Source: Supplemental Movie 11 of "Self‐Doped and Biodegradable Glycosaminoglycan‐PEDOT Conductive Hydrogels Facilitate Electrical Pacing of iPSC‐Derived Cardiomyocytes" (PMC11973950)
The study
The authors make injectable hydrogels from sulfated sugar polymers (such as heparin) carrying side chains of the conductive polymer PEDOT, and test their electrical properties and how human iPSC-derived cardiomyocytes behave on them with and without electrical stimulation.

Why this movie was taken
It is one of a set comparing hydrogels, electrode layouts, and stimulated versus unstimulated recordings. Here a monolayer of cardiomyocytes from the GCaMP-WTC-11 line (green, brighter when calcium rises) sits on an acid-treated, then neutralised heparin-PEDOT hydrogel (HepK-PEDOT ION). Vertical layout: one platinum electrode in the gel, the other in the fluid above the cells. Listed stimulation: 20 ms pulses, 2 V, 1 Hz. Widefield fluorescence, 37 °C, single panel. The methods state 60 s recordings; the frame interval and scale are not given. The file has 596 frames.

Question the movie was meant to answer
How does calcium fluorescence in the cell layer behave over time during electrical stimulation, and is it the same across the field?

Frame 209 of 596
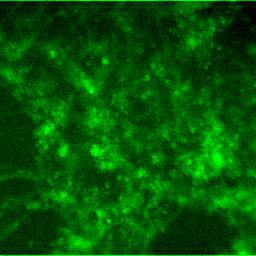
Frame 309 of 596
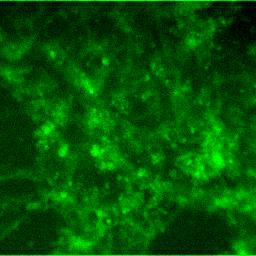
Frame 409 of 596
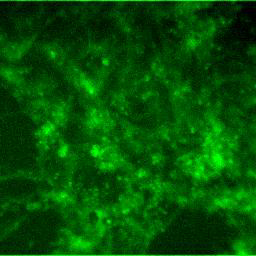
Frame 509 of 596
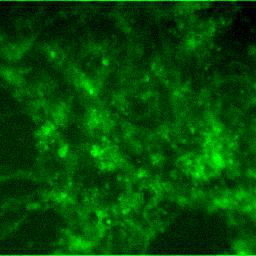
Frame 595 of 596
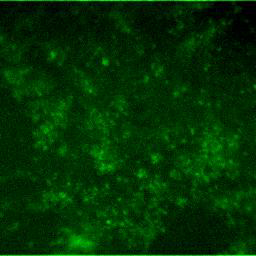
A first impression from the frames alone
A nearly silent cell fires one late, prolonged calcium event while the sheet relaxes. At frame 374 this cell stands out brightly while the clump and the rest of the sheet are near rest. It is not a bright object in sampled frames 340, 357, 391 or 409. The earlier measurements put its rise about 0.35 s behind the sheet and its duration near 0.6 s, longer than its neighbours, and the next sheet beat is on time. Inference: it could be a poorly coupled cardiomyocyte reached late, a spontaneous store-release wave in a loaded cell, or a non-myocyte with a slower, possibly stretch- or IP3-linked calcium response. One event among 59 beats argues against routine pacing of this cell.

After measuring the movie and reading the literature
A mostly silent heart cell occasionally joins in
One small cell in a paced sheet of lab-grown heart cells fires one large, late calcium event in a minute, and in the unpaced recording of the same spot fires twice near the start of a sheet beat, each time with calcium sweeping from the same side, so it is a real, rarely responding cell rather than debris.

What cannot be tested comes first: there is no voltage signal, cell marker, junction stain or blocker, and the evidence is three events from one cell. Cause and mechanism are therefore inferred.

What is seen is solid. The sheet beats every ten frames. Beside the bright clump, one small cell barely changes with those beats (median 4.6 grey levels against 23.3 around it). At frames 370-379 it alone more than doubles in brightness, the largest departure from the regular beat in the file. It rises about 0.34 s after the sheet and lasts 0.58 s against 0.44 s. It is fixed in place and unsaturated. It does this on one of 59 beats.

Movie 12 shows the same field unstimulated. The same cell fires there on two of 21 checked beats, once fully and once partly. Both start within 1.2 frames after a sheet upstroke when beats are about 26 frames apart (chance 0.0017, or 0.0067 two-sided, post hoc). Under the looser test of falling anywhere within the sheet's transient, chance is 0.064, so the link to the beat rests on two onsets. In all three events the rise sweeps from the clump-facing side; five ordinary beating spots lack such a sweep.

I favour a poorly coupled cell, probably a myocyte, usually missed by the sheet and occasionally triggered through its clump-facing contact (about 50%). Several measurements count against it. The slow sweep suggests an internal calcium wave rather than plain electrical capture. The paced event is much later than the unpaced ones. The partial event is narrower than the sheet beat, so width does not support a myocyte. Of four weak late bumps, one clearly exceeds controls. A spontaneous wave from a fixed site (23%) and a non-myocyte responding to neighbours (20%) remain open. Debris is effectively excluded.

The source paper gives whole-sheet pacing and averages; Figure 4 has no single-cell traces, and the supplements and graphical abstract add none. It says conductive gels lacked unsynchronised clusters. Off-beat single sites were detected in all five conductive-gel recordings opened, Movies 3 and 9-12, which qualifies that statement only at single-cell scale; only one control-gel movie was opened, so the gels are not compared.

Intermittent, delayed firing beside a paced sheet is already known: PMC12787915 shows it in added rat cells, at 20 of 42 waves. What remains new is small: one resident human cell, three events in 80 beats, always starting on the same side. Voltage plus calcium imaging with troponin and connexin-43 staining at this site would decide.

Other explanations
Spontaneous store-release wave from a fixed site in a poorly coupled cell (about 23%): fits the sweep, the identical starting side, the rarity and the late paced event; against it is only the close timing of two unpaced events. Not excluded.
Non-myocyte, or immature cell, with a calcium response triggered by neighbours (stretch, IP3 or calcium through junctions) (about 20%): fits the sweep and rarity; against it, metabolic selection for cardiomyocytes (not a purity measure) and the fast rise. Not excluded.
Stretch as the sheet relaxes (about 5%): fits the one paced event; both unpaced events came at the upstroke.
Debris, drift, focus or compression artefact (about 2%): fixed position, no saturation, recurrence in a second recording with the same sweep.
Firing on every beat: refuted by the trace.

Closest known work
PMC12787915 (opened), nearest: single rat cardiomyocytes on fibres laid on a monolayer paced at 1 Hz with 20 ms pulses first fire randomly or at variable delay, later fire late on about half the waves (20 of 42), attributed to too few contacts. Same: a cell beside a paced sheet with intermittent, delayed calcium transients. Different: added rat cells, much higher success than 3 in 80 beats here. Left as new: only that a resident cell in a human sheet shows it, with the same starting side paced and unpaced.
PMC3069979 (opened): hiPSC cardiomyocytes have spontaneous whole-cell transients using L-type, ryanodine- and IP3-sensitive calcium sources; rhythmic in all 96 cells tested, unlike this nearly silent cell. It leaves a store or IP3 source possible.
PMC9970973 (opened): only 19-50% of adult cells coupled to hiPSC cardiomyocytes; same idea, different cells.
PMC12259345 (opening of abstract only): model of reduced coupling.

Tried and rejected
Duplicate or spliced frames, saturation, drift. Regular hidden firing. Response caused only by stimulation: rejected, it fires unstimulated. Change of firing rate with pacing: 2 against 1 event in a minute, untestable. Weak late bumps as failed recruitments: only 1 of 4 clearly exceeds controls. Width tracking the sheet as evidence for a myocyte: dropped, the partial event goes against it. Sweep as a general method artefact: five ordinary beating spots do not show it (R2 0.32-0.52, small core spread), but two weaker events of a neighbouring cell gave noisy, inconsistent directions (R2 0.42, 0.33). Difference between conductive and control gels: not tested, since only one HepK movie was opened; the five-movie limit is used up, leaving Movies 1, 2, 4, 5, 6 and 8 unopened. In Movie 9 the sheet itself does not follow every pulse (48 detected upstrokes), so its off-beat counts are not clean evidence. A nearby spot alternates large and small beats (51.8 versus 35.6); not pursued.

